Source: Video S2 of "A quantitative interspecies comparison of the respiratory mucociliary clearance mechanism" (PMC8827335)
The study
The authors use high-speed video reflection microscopy on freshly excised, unwashed tracheas of four mammals and two birds to measure ciliary beating frequency, metachronal waves (coordinated ciliary activity) and mucus transport.

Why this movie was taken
It is one of four example recordings, here from pig. A piece of the anterior wall of the central trachea is viewed from the air side at about 30 °C and over 95% humidity, with no fluorescent marker. Grey levels come from light reflected at the air-mucus interface and report surface relief; individual cilia are not visible. Puffball spores (about 3.5 µm) were blown onto the mucus as tracer particles; other debris may also serve as tracers. The images are dynamically filtered and slightly contrast enhanced. By the paper's convention, the cranial end is up. Single panel; printed clock 0.000 to 1.000 s; camera typically 500 Hz; scale bar 100 µm.

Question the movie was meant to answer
How do the mucus surface and the particles in it behave over time, and how do any motions of the two compare in speed and direction?

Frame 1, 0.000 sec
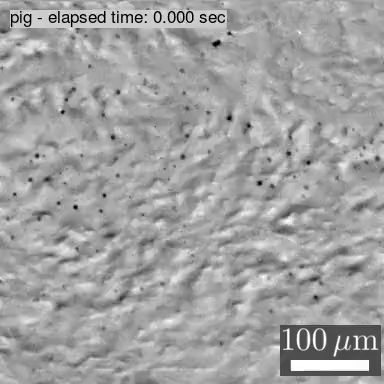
The pig trachea is lined by a ciliated epithelium whose cells each carry a few hundred motile cilia, bathed in thin periciliary liquid beneath a mucus layer secreted by goblet cells and submucosal glands. In airways generally, dynein-driven cilia beat some 10 times per second or more. Their tips push the mucus during the effective stroke and they recover lower down, so trapped particles are carried toward the larynx. Neighbouring cilia, coupled through the fluid, beat slightly out of phase, and this offset travels as a metachronal wave, which need not match the mucus in speed or direction.

The movie probes exactly that comparison: surface relief reports deformation of the mucus by whatever lies beneath, while spores report movement of the mucus itself.

At this instant the mucus surface is rumpled into short, discontinuous ridges, roughly transverse to oblique to the tracheal axis and mostly tens of micrometres long. They are probably wave crests raised by patches of cilia, though static mucus folds could look similar. Dark specks, many about spore-sized and a few clumped, sit on or in the mucus, more densely in the cranial half. One frame cannot show whether cilia are beating or mucus is flowing; later displacement of ridges and specks must decide.

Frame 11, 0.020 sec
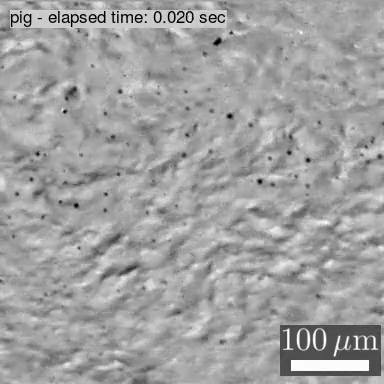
The cilia are evidently beating under the mucus, because its surface relief reorganises within 20 ms, far too fast for static folds, which now look unlikely for most ridges. In the caudal half, a deep depression weakens and breaks up, while oblique ridges to its left sharpen. The spores meanwhile keep their mutual arrangement and shift only about 1.5–3 µm, rightward and cranially in similar measure overall. Left-side spores tend more rightward, and a few of the darkest spores farther right go almost straight cranially. That is roughly 0.1–0.15 mm/s, with the cranial component expected for clearance.

So the relief is not simply a pattern carried along with the mucus. Probably groups of cilia at different phases lift and lower the mucus locally, and its cohesive gel averages their pushes into a smoother drift. The ridges change shape too much to assign a wave direction or speed. Since 20 ms is probably only a fraction of one beat, the spore shift could still include some back-and-forth motion; longer tracking must show net transport.

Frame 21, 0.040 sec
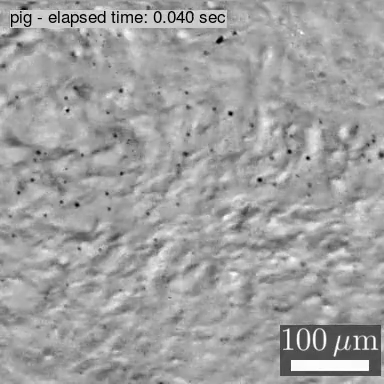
The cilia keep deforming the mucus out of step from patch to patch. Of the two deep oblique troughs left of the midline in the caudal half, the more caudal fades within about 10 ms. Its neighbour persists for several more milliseconds, then shrinks as a transverse trough deepens beside it. Meanwhile, ridges running more nearly along the tracheal axis rise in the right cranial half. This staggered timing suggests that neighbouring ciliary patches are at different beat phases and perhaps differently oriented. Because troughs mostly form and fade, a wave speed is still not measurable.

Most spores continue rightward and cranially, now slightly more rightward, by roughly 1.5–3 µm, again about 0.1 mm/s, which makes net transport more likely. The mucus is not moving as a rigid sheet, however: two left-side spores about 20 µm apart shift by roughly 1 and 4 µm, and one further caudally barely moves. The gel is probably being stretched and sheared locally, although surface tilting could also displace individual spores. At typical beat rates, 40 ms is still less than one cycle.

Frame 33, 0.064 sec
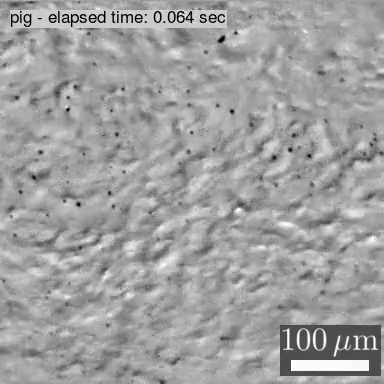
The cilia have remodelled most of the mucus relief again, and one deformation can now be followed as it travels. Just caudal to the centre, a raised highlight beside a fading trough shifts rightward and somewhat cranially, by roughly 13–15 µm from about 0.044 s to now, or some 0.7 mm/s. A near-axial ridge among the spores on the right also leans and shifts rightward.

Most spores advance only about 1–5 µm over the interval, rightward and cranially, at roughly 0.1 mm/s. The deformation is thus several times faster than the mucus, as expected if successive ciliary patches lift the mucus in turn. One highlight, though, could also shift because the surface tilts, so this is only a tentative wave speed.

A prominent dark spore on the right, which has been moving almost straight cranially at about 0.1 mm/s, shrinks within about 4 ms near 0.054 s to a small, faint dot, while a neighbour darkens. The tilt or depth of the surface could alter their contrast. Alternatively, the dark spore was sitting high on the surface and was suddenly drawn into the mucus, in which case its earlier path need not have been that of the gel. The other spores have kept up their drift for 64 ms, which strengthens the case for net clearance.

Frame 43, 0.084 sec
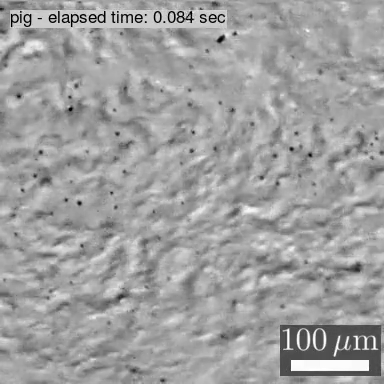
The ciliary patches keep deforming the mucus in different ways at the same time. The highlight followed earlier, just caudal to the centre, continues almost purely rightward by roughly 14 µm, keeping its speed of about 0.7 mm/s, and broadens into a transverse ridge. That supports a travelling deformation with a steady speed. The bright crest beside it fades within about 15–20 ms almost without moving, and farther caudally on the right a transverse trough deepens and lengthens with its darkest end fixed. Probably phase coordination extends over only short distances, so some deformations travel while others simply rise and collapse.

Most spores drift 1–5 µm (roughly 0.05–0.25 mm/s), more rightward than cranially, so the mucus and the tracked deformation share a broad direction but not a speed. The large clump at the cranial edge makes no cranial progress and may slip back by about 1 µm. Clearance is therefore locally uneven, perhaps from elastic recoil, weak ciliary drive or surface tilt.

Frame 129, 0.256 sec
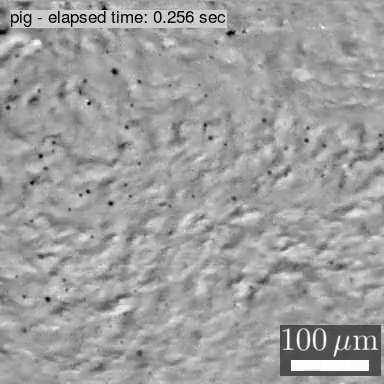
The cilia are now producing sustained clearance: over 172 ms, spores embedded in several parts of the field have moved about 14–27 µm, or 0.08–0.16 mm/s. Back-and-forth motion within a beat therefore cannot explain the drift. Their path is oblique, about 30° cranial of rightward, and similar in the cranial, middle and caudal thirds. The large clump at the cranial edge has advanced about 15 µm, so its earlier stall was temporary.

New spores also reach the mucus. In the caudal left, several large blurred dark patches appear and sharpen over about 80–100 ms into round dark dots while moving almost straight cranially at 0.13–0.15 mm/s; one then dims abruptly near 0.25 s. These are probably dry spores still settling from the air, so their path is not the path of the gel.

The gel stretches and compresses as it travels. Two spores near the centre close from about 30 to 20 µm apart, and the trailing one advances quickly, pauses for some 30 ms, then moves on, probably through pulsed ciliary pushing. Just caudal to the centre, a bright crest fades and re-forms near the same place while the spores drift on. The deformation is therefore probably driven by the ciliated patch beneath rather than carried by the mucus. The re-formed crest seems to shift rightward at roughly 0.5 mm/s, tentatively supporting a wave faster than transport.

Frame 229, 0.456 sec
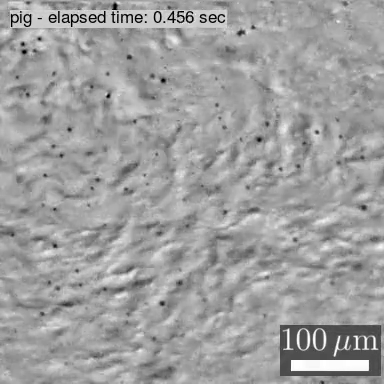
The cilia keep clearance going while they reshape the mucus surface over and over. Embedded spores have advanced about 17–30 µm in 200 ms, or 0.08–0.15 mm/s, much as before, so transport shows no sign of tiring. They go obliquely, about 30° cranial of rightward, in all parts of the field, although the clump at the cranial edge moves about 13 µm rightward with almost no cranial gain, so the gel is deflected or driven differently there.

Spores keep landing. Near the right edge one appears as a blurred patch near 0.27 s, sharpens, and moves straight cranially by about 17 µm until 0.40 s. It then turns abruptly and moves about 6 µm rightward within some 32 ms, probably because the mucus has captured it and carries it along. Several others across the field show the same straight cranial approach, dim suddenly and turn onto the oblique path of their neighbours.

Just caudal to the centre, a bright transverse crest rises and vanishes between about 0.40 and 0.42 s, and a trough occupies nearly the same place by 0.436 s, while embedded spores move only about 4 µm. This supports local ciliary forcing beneath moving mucus. The trough then mainly shortens in place, so it gives no reliable wave speed.

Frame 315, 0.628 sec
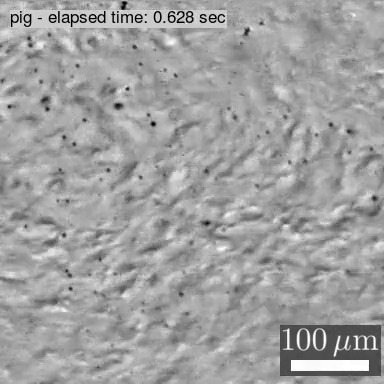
The cilia keep rebuilding the mucus relief in the same places while they carry the mucus onward. An oblique trough left of the midline occupies almost the same spot as at 0.456 s, although a spore beside it has advanced about 19 µm. A pale, raised oval in the right middle appears near 0.58 s and collapses by 0.628 s without clear displacement. Ridges also keep their regional orientation, transverse caudally and near-axial in this right-middle region. The pattern is therefore probably set by fixed ciliated patches beneath.

Most embedded spores have advanced another 13–27 µm, or 0.08–0.16 mm/s, obliquely rightward and cranially, so clearance holds its pace. Forcing stays uneven: next to the oval, two spores slow strongly as it collapses, and another nearby pauses until about 0.596 s, then advances roughly 5 µm in 32 ms. Near the centre a darker spore moves almost straight cranially at about 0.12 mm/s, then loses about half its darkness near 0.62 s; like the earlier arrivals, it was probably still settling and has just been captured. These deformations mainly rise and collapse, adding no reliable wave speed.

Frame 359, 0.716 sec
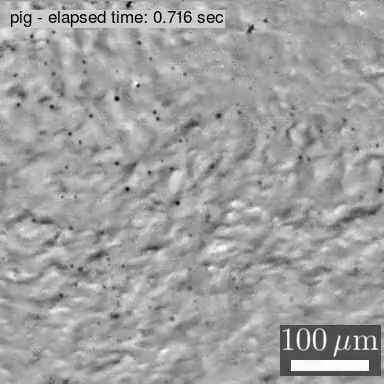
The cilia still drive steady clearance while bringing the mucus surface back to similar shapes. Left of the centre, a pale crest and an oblique trough nearby are lost in between, then return in almost the same places as 88 ms ago, although spores beside them have moved on by 12–14 µm. The same holds across the field: the relief is inverted about 44 ms after the first moment and restored at 88 ms. The cilia are therefore probably beating about 11 times per second, from fixed patches.

Most embedded spores advance 7–15 µm, or 0.08–0.17 mm/s, about 30–40° cranial of rightward. Transport varies over tens of micrometres: on the cranial left, three embedded spores within about 65 µm of one another move roughly 9–14 µm, at angles between about 15° and 40°, so the gel is probably stretched and sheared. A larger, darker spore among them moves almost straight cranially, as do two between the caudal region and the centre. These appeared only recently and sharpened as they moved, so they are probably still settling and do not report the direction of the mucus.

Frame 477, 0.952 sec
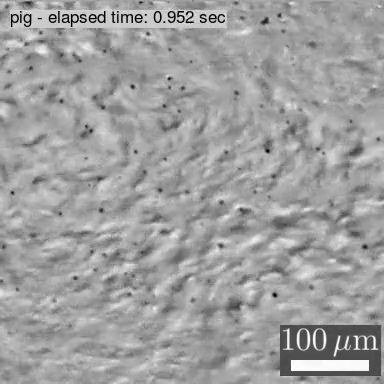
The cilia keep clearing mucus at an undiminished pace: most identifiable spores advance about 19–37 µm in 236 ms, or 0.08–0.16 mm/s, obliquely and more rightward than cranially. In the caudal right, a spore arrives as a blurred patch near 0.74 s and sharpens while moving straight cranially at about 0.14 mm/s. From about 0.86 s it turns onto the oblique path, probably because the mucus has captured it. Two embedded left-side spores close from about 17 to 8 µm apart, suggesting local compression as the gel travels.

Just right of centre, one patch of mucus completes a forcing cycle: a transverse trough at 0.868 s gives way to a bright crest by about 0.92 s, and a trough is forming again in nearly the same place at 0.952 s. The relief now best matches that at about 0.856 s, so the cycle lasts roughly 95 ms, or 10–11 beats per second, slightly slower than the earlier 88 ms recurrence. While present, the crest creeps rightward at about 0.4–0.5 mm/s, whereas an adjacent spore moves obliquely at about 0.17 mm/s. This again tentatively favours a ciliary wave outpacing the mucus.

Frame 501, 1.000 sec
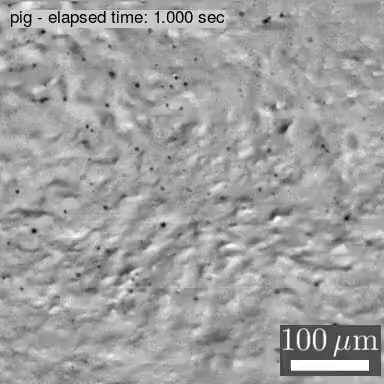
The cilia sustain clearance to the end of the recording. Most trackable spores advance another 3–8 µm in 48 ms, or 0.06–0.17 mm/s, more rightward than cranially. Flow remains uneven: near the centre a spore moves almost straight cranially at about 0.1 mm/s, while one in the right cranial half shifts by no more than about 2 µm.

Just right of centre, the trough seen forming at 0.952 s deepens within 8–16 ms and sharpens into an oblique, cusped furrow. It largely disappears by 1.000 s, leaving a pale crest near its starting place. This trough is deepest about 100 ms after the previous one, so this patch beats about 10 times per second, somewhat slower than the roughly 11 per second suggested by the 88 ms recurrence. The furrow changes shape too much to yield a wave speed.

Overall, mucus advances slowly and obliquely at about 0.1 mm/s while fixed ciliary patches rapidly deform it. The few travelling deformations seemed several times faster, moving mainly rightward, but a coherent wave direction across the field remains unproven.

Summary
Beating cilia drive the pig tracheal mucus forward while rhythmically deforming its surface, and the cohesive gel averages their pushes into a slower, fairly steady drift. The relief reorganised by 0.020 s, and spores showed sustained clearance by 0.256 s. Embedded spores then kept advancing at about 0.12 mm/s (mostly 0.08–0.15) until 1.000 s, obliquely and about 30° cranial of rightward, with brief pauses and local shear. The clump near the cranial edge moved about 70 µm in the full second, mainly rightward.

Across most of the field the relief inverts after about 44 ms and returns after about 88 ms, so the cilia probably beat about 11 times per second. Patches differ: local rates run from about 10 to 12.5 per second. The site in the kymograph, just right of centre, is a slow one, with ten troughs at nearly one position, about 100 ms apart. Because mucus keeps passing through while the site stays put, the rhythm probably comes from the fixed ciliated patch beneath.

Spores also landed during the movie. They appeared as large blurred patches, sharpened over about 80–150 ms while moving almost straight cranially, and many then dimmed abruptly before taking up the oblique path of the mucus. Before that switch they probably do not report mucus flow.

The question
The movie largely answers this. It clearly separates the two motions: embedded spores show net transport at about 0.12 mm/s, while surface deformations recur about 11 times per second at fixed sites. The waves are only partly travelling. With a typical spacing of about 27 µm, a rate of 11 per second implies roughly 0.3 mm/s, and the clearest highlight, at 0.044–0.084 s, moved at a steady 0.7 mm/s. Travelling deformations are therefore about two to six times faster than the mucus. Averaged over the field, propagation favours a direction about 20° cranial of rightward, close to that of the mucus, but the bias is weak: about 60% of the wave power runs forward. Local directions range from oblique caudal to straight cranial and stay fairly stable through the movie. Many deformations merely rise and collapse.

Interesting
1. Neighbouring patches do not share one beat rate. The main rhythmic site runs at about 9.5–10 per second, while relief about 50 µm caudal to it runs at about 11.5 per second, so its troughs come progressively earlier. Hydrodynamic coupling is probably too weak to lock them. Reflection recordings of airway cultures likewise show coordination limited to patches (PMC13672628). Confidence is moderate to high for the difference, low for its cause; longer recordings mapping frequency and phase would test it.

2. Capture by the mucus looks abrupt. At least ten spores dimmed suddenly, one within about 4 ms, and most then turned from a common straight cranial path to the local flow. Falling through air viewed at a slant, then wetting and engulfment, would explain the blur, the shared path and the dimming; a spore riding on the surface film is an alternative. Confidence is moderate. Tilting the view or focusing through the surface would separate them.

3. Mucus advances roughly 10 µm per beat, yet direction and spacing vary between nearby embedded spores. Ciliary polarity may differ between patches, with the gel integrating their pushes. Confidence is moderate for the shear and low for the cause. Tracking embedded spores only, then staining basal feet in the same tissue, would test it.

